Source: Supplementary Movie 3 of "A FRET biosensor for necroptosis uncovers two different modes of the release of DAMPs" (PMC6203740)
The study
The authors build a sensor called SMART, a modified fragment of the necroptosis protein MLKL placed between ECFP (FRET donor) and YPet (acceptor). They film it in living cultured cells given different cell-death stimuli.

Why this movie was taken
It is part of testing the sensor's specificity. L929 mouse fibrosarcoma cells stably expressing SMART are treated with TNF plus GSK'872, a RIPK3 inhibitor, a combination used here to induce apoptosis. Left: FRET/CFP ratio of SMART in pseudocolour (no colour scale is shown in the frames). Right: DIC (grey) merged with SYTOX (cyan), a dye that stains cells whose membrane has become permeable. Widefield DeltaVision microscope, 60x oil lens. The printed clock runs from 30 to 150 min, probably time after stimulation, though this is not stated; the frame interval is not given. Scale bar 20 µm.

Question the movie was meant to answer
How, if at all, do the SMART ratio, cell shape and SYTOX staining change over time under this treatment?

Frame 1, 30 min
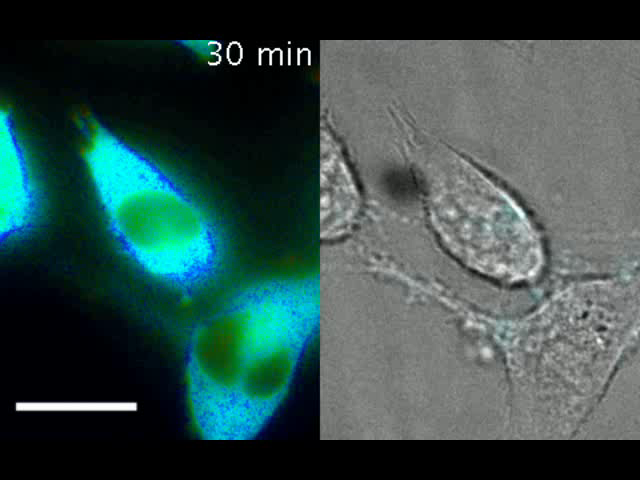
These L929 fibrosarcoma cells carry a death switch downstream of the TNF receptor. From other work, TNF can drive RIPK1 to activate RIPK3, which phosphorylates MLKL; MLKL then oligomerises and permeabilises the plasma membrane, which is necroptosis. GSK'872 blocks RIPK3's kinase activity, so MLKL should stay unphosphorylated, while inhibitor-bound RIPK3 can still help assemble RIPK1, FADD and caspase-8 and so promote apoptosis. SMART places an MLKL fragment between ECFP and YPet, so a shift in FRET/CFP ratio would report its response to necroptotic signalling. The test is whether cells dying by the other route leave that ratio unchanged.

At 30 min the cells look alive and sealed. SMART fills the cytoplasm at a broadly similar ratio and is dimmer in the nuclei, so the different nuclear ratio is less certain. The central cell is teardrop-shaped and thick-edged, with fine processes at its narrow end that are probably retraction fibres; the neighbour below is flat and well spread, with two nuclear profiles. Neither cell shows obvious blebbing. SYTOX gives only faint patches and no strong nuclear staining, so the membranes still exclude the dye. With no untreated frame, this is the movie's reference state rather than a true baseline.

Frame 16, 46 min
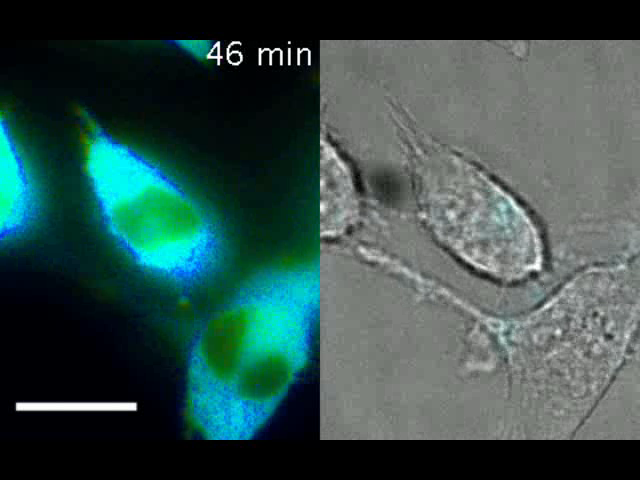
The cells are still in a pre-death phase: over these 16 minutes neither the necroptosis readout nor the membrane barrier has visibly changed. SMART keeps essentially the same cytoplasmic ratio in the central cell and its spread neighbour. The speckled fringe at the central cell's blunt end broadens a little, but signal there is weak and focus may be shifting, so I would not read it as a sensor response. SYTOX still stains no nucleus, so the membranes remain sealed.

The central cell keeps its teardrop shape and fine processes without blebbing, although its nuclear outline becomes somewhat more angular, perhaps through slight deformation or rotation. The neighbour shifts its margin slightly and remodels a small protrusion, consistent with a working cytoskeleton. Caspase-8 may already be assembling with RIPK1 and FADD, but nothing here reports it. A steady ratio before death fits blocked RIPK3 but does not yet test specificity.

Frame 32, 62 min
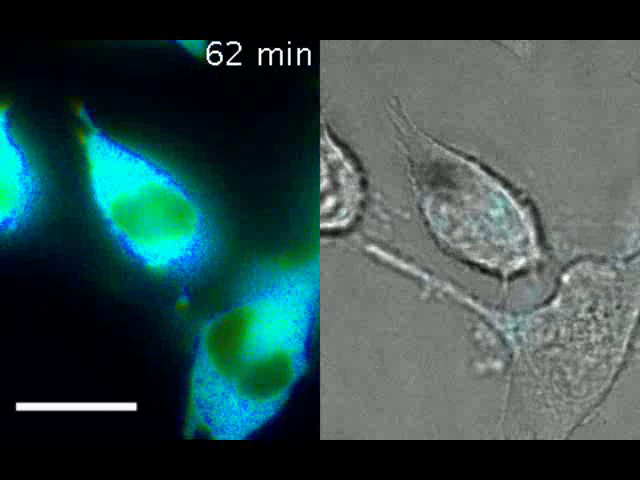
The central cell is beginning to pull in its blunt end, while the necroptosis readout and membrane barrier stay unchanged. Its lower edge draws back from a small adherent spot, tapering toward it around 54 min and then retreating about 4 µm by 58 min, which leaves a thin tether, probably a retraction fibre. The SMART-filled body does not shrink overall, so this is a local withdrawal rather than loss of volume. Its upper flank looks more uneven, with small bumps but no clear blebs.

This suggests actomyosin contraction outpacing adhesion. In apoptosis, caspase cleavage of ROCK1 can drive such contraction, but ordinary motility could also produce this modest change, and no caspase activity is reported here. The cell at the edge of the field pushes out a brief bulge around 56–58 min and withdraws it, so its cortex is also active. The spread neighbour stays flat.

SMART's cytoplasmic ratio holds steady through this shape change, and SYTOX still stains no nucleus. That fits blocked RIPK3, though death is not yet evident.

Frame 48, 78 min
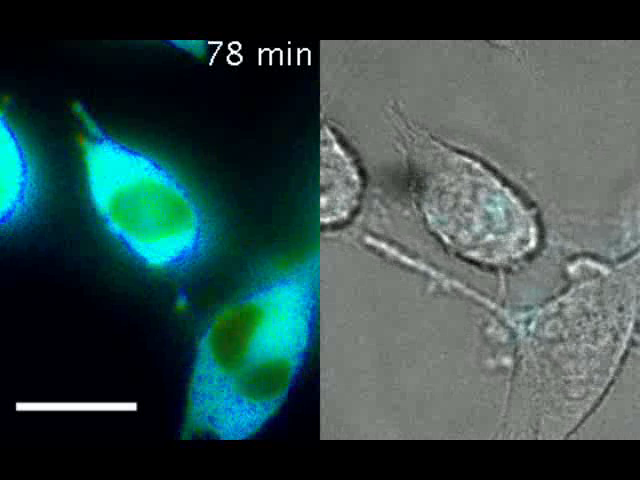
The main change is in the spread neighbour, which withdraws the lobe of its margin facing the central cell. It thins that lobe gradually and pulls most of it back by a few micrometres between 74 and 78 min, leaving a bright, thick fold; SMART signal recedes from the same area. Its opposite edge also looks thicker. Weakened adhesion under actomyosin tension would explain this, whether from early apoptotic contraction or ordinary ruffling and retraction. The cell body remains spread.

The central cell stays pulled in, its blunt end rounder and the tether still attached. Its flank is smoother than at 62 min, so those bumps were probably passing cortical activity rather than the start of sustained blebbing.

SMART shows no clear ratio shift in either cytoplasm; the narrower speckled fringe around the central cell lies in weak signal. SYTOX still stains no nucleus, so the membranes hold. The specificity test still awaits clear death.

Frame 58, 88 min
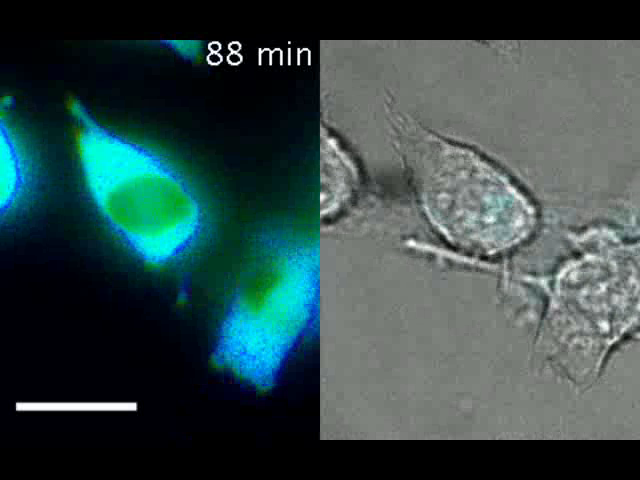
The spread neighbour abruptly collapses, the first strong sign of cell death in this movie. It stays flat until about 84 min, with small protrusions working at its outer margin, then pulls in its far end from 86 min. By 88 min it is a compact, thick body with a lumpy surface, dragging its long process along. Such fast contraction fits apoptotic execution, in which caspase-cleaved ROCK1 is known to drive actomyosin while adhesions fail; caspase activity is not reported here. This makes the lobe withdrawal at 78 min more likely an early step, though ordinary retraction remains possible.

SMART's cytoplasmic ratio stays broadly in its earlier range through the collapse. The slight, patchy variation is hard to interpret while the cell thickens and leaves focus, which probably also explains the blurred, partly lost nuclear profiles. SYTOX still stains no nucleus, so contraction precedes any detectable permeabilisation. The central cell remains teardrop-shaped and tethered, so the cells are not dying in synchrony.

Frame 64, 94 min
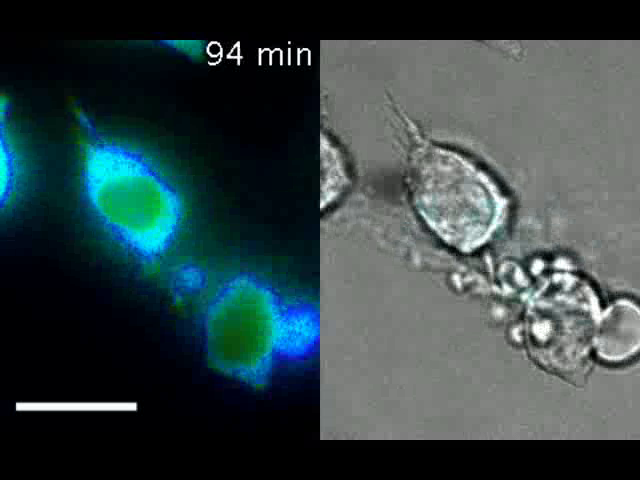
The spread neighbour moves from contraction into vigorous blebbing, which makes apoptotic execution the best reading of its collapse. A large, smooth bleb appears by 90 min; by 92 min the body has rounded and grown clusters of small blebs, and the process it was dragging has broken up or retracted into beads. Probably actomyosin pressure drives cytosol out where membrane detaches from the cortex. The blebs hold SMART and SYTOX stains no nucleus, so the membrane still appears sealed, unlike in lytic necroptosis.

SMART's cytoplasm thins to a rim around a large nuclear-ratio region, probably the rounded nuclei with cytosol displaced into blebs. The blebs' ratio differs somewhat from the earlier cytoplasm, but they are dim and out of focus, so this is not clearly a sensor response.

Between 92 and 94 min the central cell abruptly shortens, withdrawing from its narrow end and leaving fibres behind. It may be entering the same program, though it has no clear blebs of its own yet.

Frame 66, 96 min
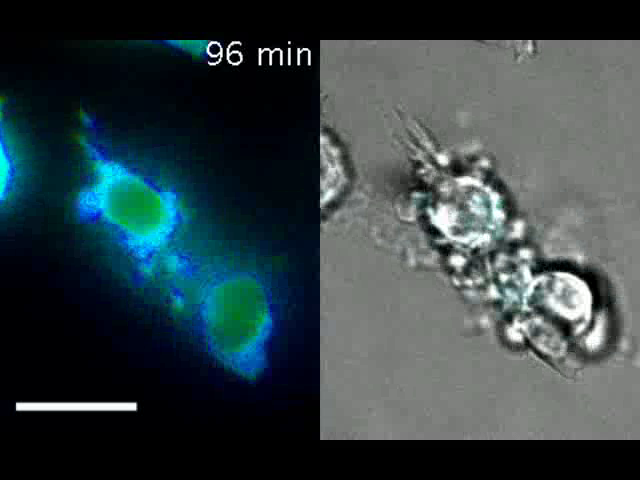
The central cell now enters full apoptotic-type blebbing, confirming that its shortening at 94 min was the start of the same program, about 8 minutes behind its neighbour. Within one 2-minute step its smooth body contracts and rounds and small blebs cover its surface, while retraction fibres still mark its former narrow end. Actomyosin squeezing, probably driven by caspase-cleaved ROCK1, fits this speed; in other cells ROCK1 cleavage is needed for forceful apoptotic contraction and blebbing (PMC8087448).

SMART's ratio in the central cell's remaining cytoplasm sits only slightly off its value before contraction, so the abrupt start of execution brings no large sensor response. The small offset could come from the thinning, moving cytoplasm. Its nuclear profile looks smaller, perhaps from early condensation or just rounding and focus.

The neighbour's large side bleb disappears from its former place in the SMART image, while large, refractile domes now crowd its body. It probably retracted or swung out of focus, showing that the surface is still being remodelled. SYTOX shows only faint patches and no strong nuclear staining, so neither cell has visibly lysed.

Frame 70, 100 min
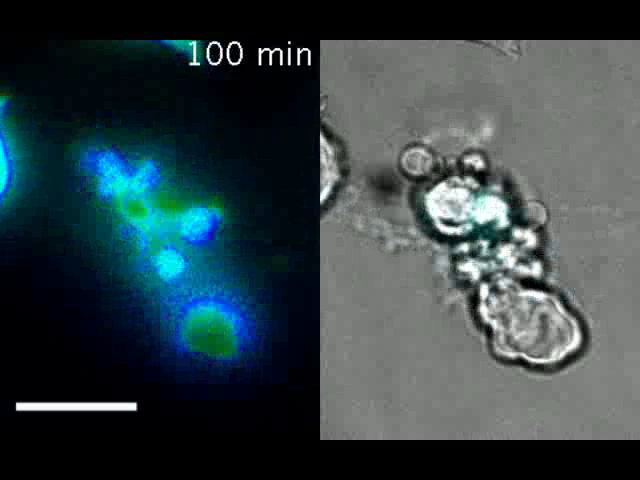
Both cells are in the most violent phase of apoptotic execution, and the central cell now breaks up into lobes. At 98 min it still surrounds an oval nuclear profile. By 100 min that profile has shrunk to small patches among several rounded bodies holding SMART, and the retraction fibres have been lost or pulled in. Nuclear condensation or fragmentation may contribute, but nothing here labels chromatin and the cell is leaving focus.

The neighbour inflates a smooth, near-spherical bleb at 98 min, which wrinkles into a lumpy body by 100 min, so its cortex is probably still contracting. The bleb coincides with the large nuclear-ratio region, so my earlier reading of that region as rounded nuclei is uncertain; it may be bleb contents.

SMART in the central cell's bodies keeps the slight offset seen at 96 min, without a large shift. SYTOX becomes stronger beside the central cell, toward its neighbour, but no distinct nucleus fills with dye, so lysis is not established.

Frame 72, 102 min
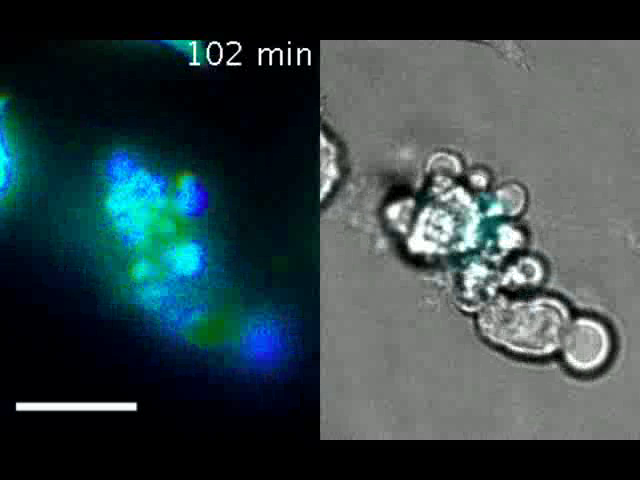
The neighbour's large lobe keeps contracting and relieves its pressure by blowing out a new bleb. Within 2 minutes its wrinkled body narrows into a smoother oval, while a clear sphere about 8 µm across swells from the end farthest from the central cell. This supports the earlier suggestion of a contracting cortex: actomyosin probably squeezes fluid cytosol through a spot where membrane has come off the cortex, leaving the granular contents behind. The swelling is local and the sphere holds SMART, unlike the general ballooning and leakage of lytic death.

The central cell keeps blebbing, with several rounded blebs around its refractile body.

SMART in the brighter bodies stays only modestly off its value before contraction. The new bleb and the nuclear-ratio patch at its base differ more, but both are dim and out of focus. SYTOX rises clearly along the central cell's side toward its neighbour, by about half within this step, without outlining a nucleus. Dye has probably reached nucleic acid there, in a leaking fragment or in released debris, while most cytosol stays sealed in.

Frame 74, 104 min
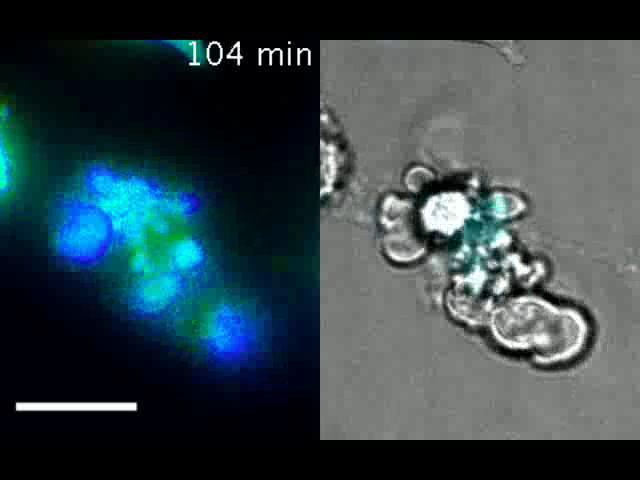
The dying cells keep redistributing cytosol under pressure, and a bleb in one place rises as another is drawn back in. The central cell contracts into a compact, refractile body and pushes out a large, clear bleb on the side away from its neighbour. The bleb is about 9 µm across in SMART and appears within one 2-minute step, while a bleb on its opposite flank shrinks. The neighbour's sphere loses its narrow neck and joins the main lobe broadly, and the pair shortens by several micrometres. A cortex probably re-formed under the sphere's membrane and is pulling it back, although tilting could contribute.

The new bleb retains SMART, which argues against general lysis. The central cell's ratio has now shifted modestly even in its brightest cytoplasm, so this is more than an edge effect from blebs moving between exposures. The shift runs opposite to the ratio rise in the paper's necroptosis movie (if its palette is the same), and SMART is known to rise in necroptosis (PMC6551708). It is therefore probably a small fall, perhaps from changed pH or ATP acting on the fluorophores. SYTOX levels off as a patch between the cells and fills no distinct nucleus.

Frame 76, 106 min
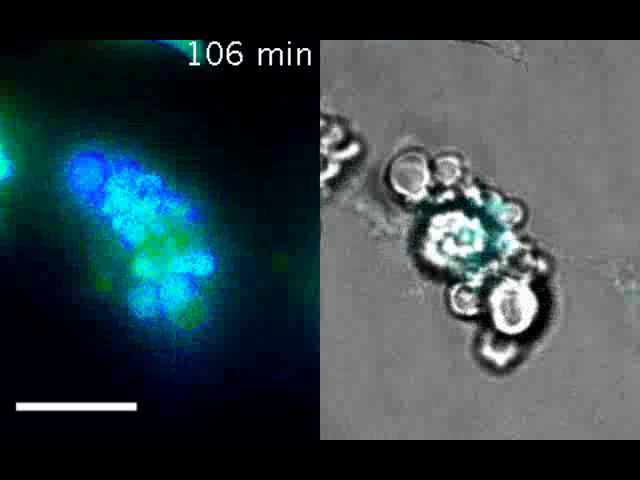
The blebs are now retracting faster than they spread, as the neighbour's cortex pulls its swollen end back together. Within 2 minutes its broad lobe and sphere collapse into a compact, refractile body about 8 to 9 µm across with a small remnant at the tip, supporting the earlier suggestion that cortex re-formed under the sphere's membrane. The central cell's large bleb leaves its flank, and a slightly smaller, smooth one sits at its far end; a small bleb there may have grown as the other retracted, or the whole body may have turned. The cell at the field edge now breaks into refractile lobes, so a third cell is probably executing too.

Where the neighbour's off-ratio sphere was drawn in, bright bodies show a near-cytoplasmic SMART ratio, which weakens any sensor-response reading of that bleb. SMART is retained, while SYTOX stays diffuse apart from a small spot over the central body, too weak to establish nuclear staining.

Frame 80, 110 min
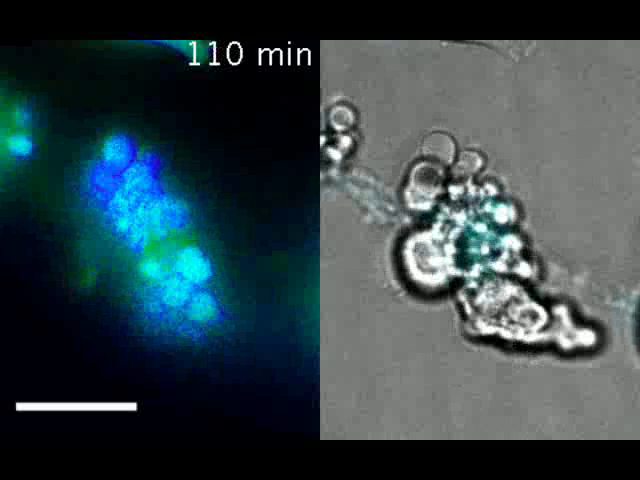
The dying cells are still cycling between swelling and contraction, so the net retraction I described at 106 min was only a brief phase. By 108 min the neighbour's compact body expands into a broad, clear, angular lobe with a finger-like tip; by 110 min it has narrowed again, with a knobbly process pointing the opposite way. Its cortex probably yields and re-forms at different sites, though turning of the loosely attached body could contribute. The central cell pushes a rounded lobe sideways, and the third cell swells and then shrinks a large bleb.

SMART signal is faint over the neighbour's expanded lobe at 108 min, but bright bodies reappear there at 110 min near the cytoplasmic ratio, which favours displacement from focus over leakage. The central cell keeps the modest shift, away from the necroptotic direction, that it reached at 104 min.

SYTOX persists as a patch beside the central lobe, overlapping the nuclear-ratio region and little stronger than at 104 min. Limited dye entry into nuclear material or staining of released debris is possible. A patch that holds steady while the cells keep SMART does not look like spreading lysis.

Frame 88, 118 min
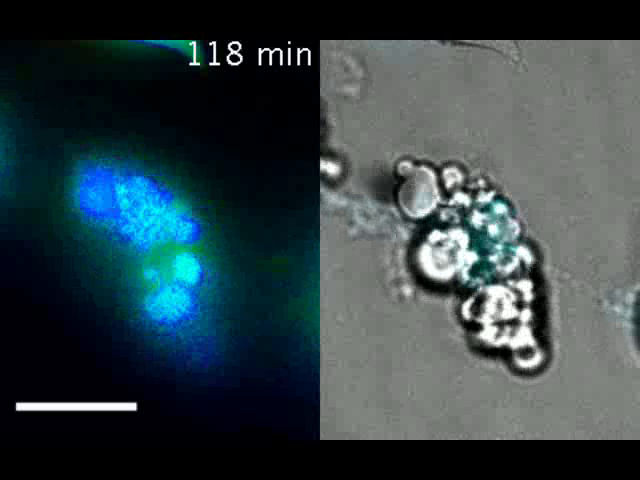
Contraction now wins in the neighbour. Its lobe and knobbly process are drawn into a compact refractile body by 112 min, and it stays compact and lumpy to 118 min with only a small tip bleb. Its cortex has probably re-formed over most of the surface, although the loose body may also have turned. The central cell still cycles: clear, thin-walled blebs swell on its flank around 114–116 min and are no longer distinct by 118 min, while its far-end bleb stretches, then shortens to an oval. Its side lobe persists, so some protrusions are becoming longer-lived.

The central cell's SMART ratio stays modestly shifted throughout, as it has since 104 min, and is easing back only slightly by 118 min. The shift is sustained, but it runs opposite to the necroptotic response, so it does not suggest MLKL activation. The neighbour's bright bodies stay near the cytoplasmic ratio. The side lobe shows little SMART, perhaps because it lies out of focus; local loss cannot be excluded.

SYTOX persists as an uneven patch at the nuclear-ratio region without filling a defined nucleus. Slight dye entry is possible, but widespread lysis is not evident.

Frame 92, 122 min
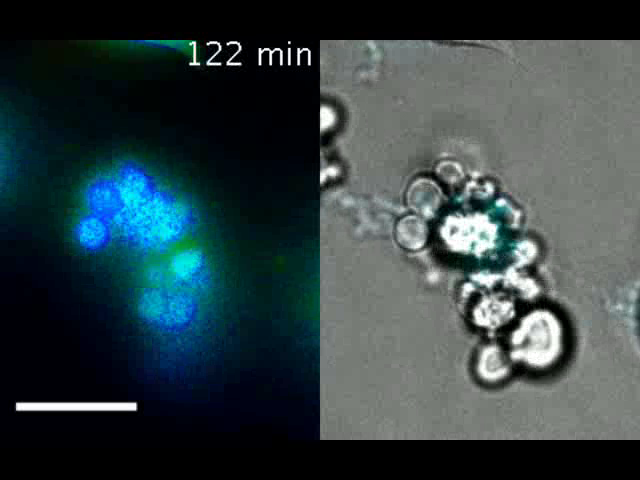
The neighbour resumes blebbing and separates into lobes, so the contraction I described at 118 min was another pause and its cortex had not stabilised. By 120 min a large, refractile lobe swells from its flank beside a smaller one. By 122 min the granular body has shrunk, leaving both lobes joined by narrow connections. Cortical tension is probably squeezing cytosol into them, perhaps toward apoptotic bodies, but no fragment clearly detaches.

The central cell's far-end bleb wrinkles by 120 min, then gives way to two smooth spheres about 5 to 6 µm across, probably by constriction, though retraction and regrowth would look similar. Its side lobe is no longer distinct beside a larger refractile body, so it may have merged or swung over the cell.

Both spheres hold SMART. The central cell keeps its modest, probably downward ratio shift, and the neighbour's dimmer lower bodies shift a little while a brighter one stays near the cytoplasmic value, so nothing moves in the necroptotic direction. SYTOX remains patchy around the central body without outlining a nucleus, so lysis is still not established.

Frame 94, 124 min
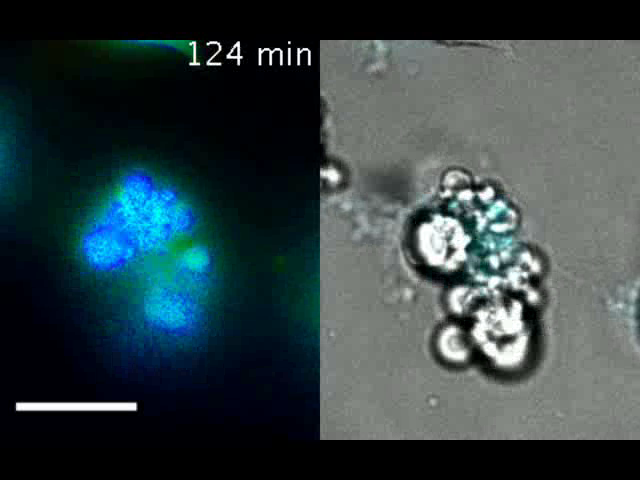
The dying cells take back much of the lobing seen at 122 min, so those narrow connections were not committed steps toward apoptotic bodies. Within 2 minutes the neighbour's large lobe rejoins its granular body as one thick, refractile mass, while the smaller lobe remains a separate sphere beside it. Cytosol probably flows back through a neck that was still open as cortex re-forms around the lobe, although tilting could bring the parts into line.

The central cell's two far-end spheres give way to a single refractile body about 9 µm across, leaving a flatter, granular zone toward the neighbour. The spheres may have been drawn in as the thick cell mass shifted over them; rotation is hard to exclude.

SMART fills this new body and persists in the neighbour's joined mass without a general ratio shift. SYTOX is more exposed across the granular zone, probably because the refractile mass has moved aside, and it still outlines no nucleus.

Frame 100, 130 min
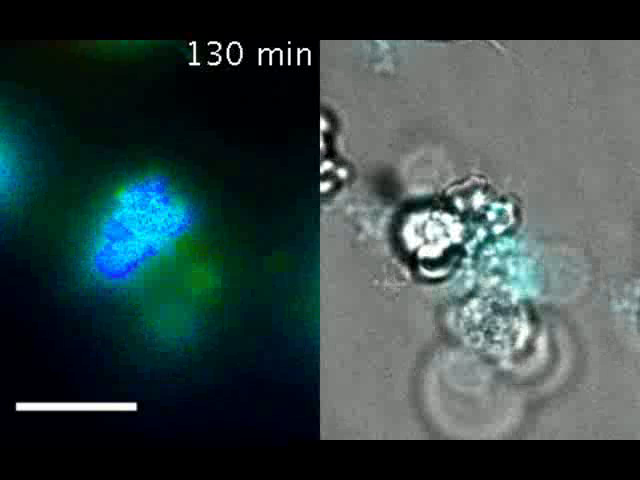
The neighbour now loses its membrane barrier and lyses, about 40 minutes after it collapsed. At 126 min it is still refractile and inflates a broad clear bleb. By 128 min its SMART signal has dropped sharply and its contrast softens; by 130 min a flat, granular remnant is left, with pale, thin balloons up to about 15 µm across. Loss of refractility and sensor together suggests that cytosol escapes through a permeable membrane while water swells the blebs. Focus alone is unlikely, since the central cell beside it stays sharp. SMART falls before SYTOX rises: the dye is unchanged at 128 min and then brightens by 130 min into a denser patch at the remnant's edge toward the central cell, probably binding exposed nuclear material.

Following prolonged blebbing, this fits secondary necrosis. In L929 cells dying after Fas activation, caspase-3-activated GSDME speeds this permeabilisation (PMC8720079), and NINJ1 can contribute in other cells; neither is tested here.

The central cell remains refractile, keeps its SMART and drifts slightly back toward its earlier ratio, so it has not lysed. The neighbour's residual ratio moves the other way as its sensor drains, but too little remains to read this as activation. Another cell at the field's edge loses much of its SMART at about the same time.

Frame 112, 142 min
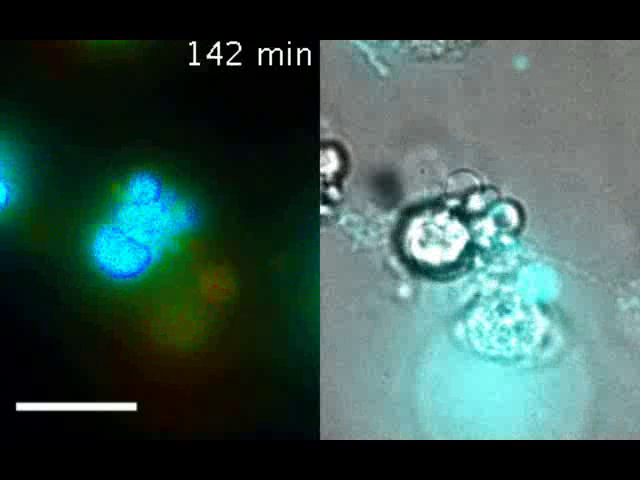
The neighbour completes lysis: SYTOX now reaches its nucleic acids, confirming the barrier loss inferred at 130 min. Dye already fills a smooth, round body about 7 µm across by 132 min, probably a condensed nucleus or nuclear fragment, and levels off there by about 138 min. Its separate balloons give way by 132 min to one about 25 µm across, which reaches roughly 27 to 29 µm by 142 min, probably by fusion and osmotic swelling. SYTOX there rises steadily to 142 min. Nucleic acid may be leaking into the balloon, although an out-of-focus second nucleus could give the same glow. Another cell at the field's edge becomes a SYTOX-stained granular remnant by 140–142 min, so it has lysed too.

The remnant's SMART ratio shifts most at the SYTOX-filled body and faintly over the balloon, where signal appears only as the dye rises. Because sensor is nearly gone and the shift tracks the dye, SYTOX bleed-through is likely to contribute, though a real late change cannot be excluded.

The central cell stays refractile, keeps blebbing and retains SMART, its modest earlier shift now mostly reversed, without dye filling its main body. Apoptotic execution and secondary lysis are thus separated in time, with no necroptosis-like ratio rise while this cell remains sealed.

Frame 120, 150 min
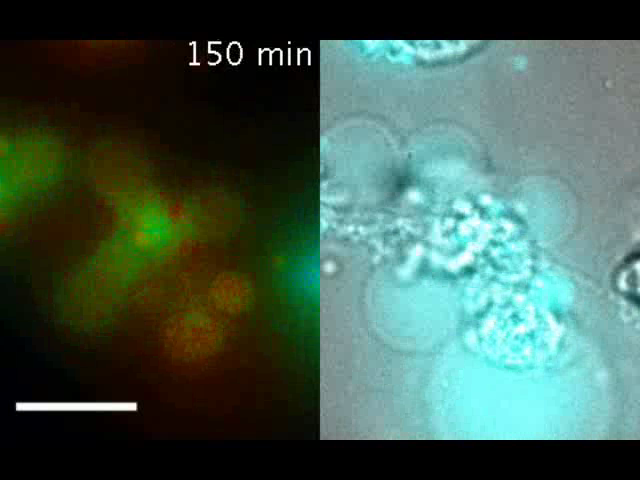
The central cell now undergoes secondary lysis, about 50 minutes after it contracted, and the third cell follows by 148 min. At 144 min the central cell is still refractile, with SMART near its earlier ratio. By 146 min its contrast softens, thin blebs spread and the ratio shifts across body and blebs together. Water probably enters through the failed membrane, swelling one bleb from about 6 to 16 µm by 150 min while SMART fades and SYTOX rises.

This shift cannot be only the bleed-through I suggested at 142 min: sensor remains readily detectable and SYTOX in the blebs is still faint. It runs in the same direction as the rise in the paper's necroptosis movie, but there the ratio rises about 25 minutes or more before dye entry, in an intact cell. A cell killed by the uncoupler CCCP in another of the paper's movies shows a similar jump as it lyses, also before dye enters, so membrane failure itself is the better explanation. Altered pH or ions acting on the fluorophores, or sensor loss exposing background, could contribute; a real SMART change cannot be excluded. A refractile cell newly visible at the opposite edge keeps a ratio closer to that of sealed cells.

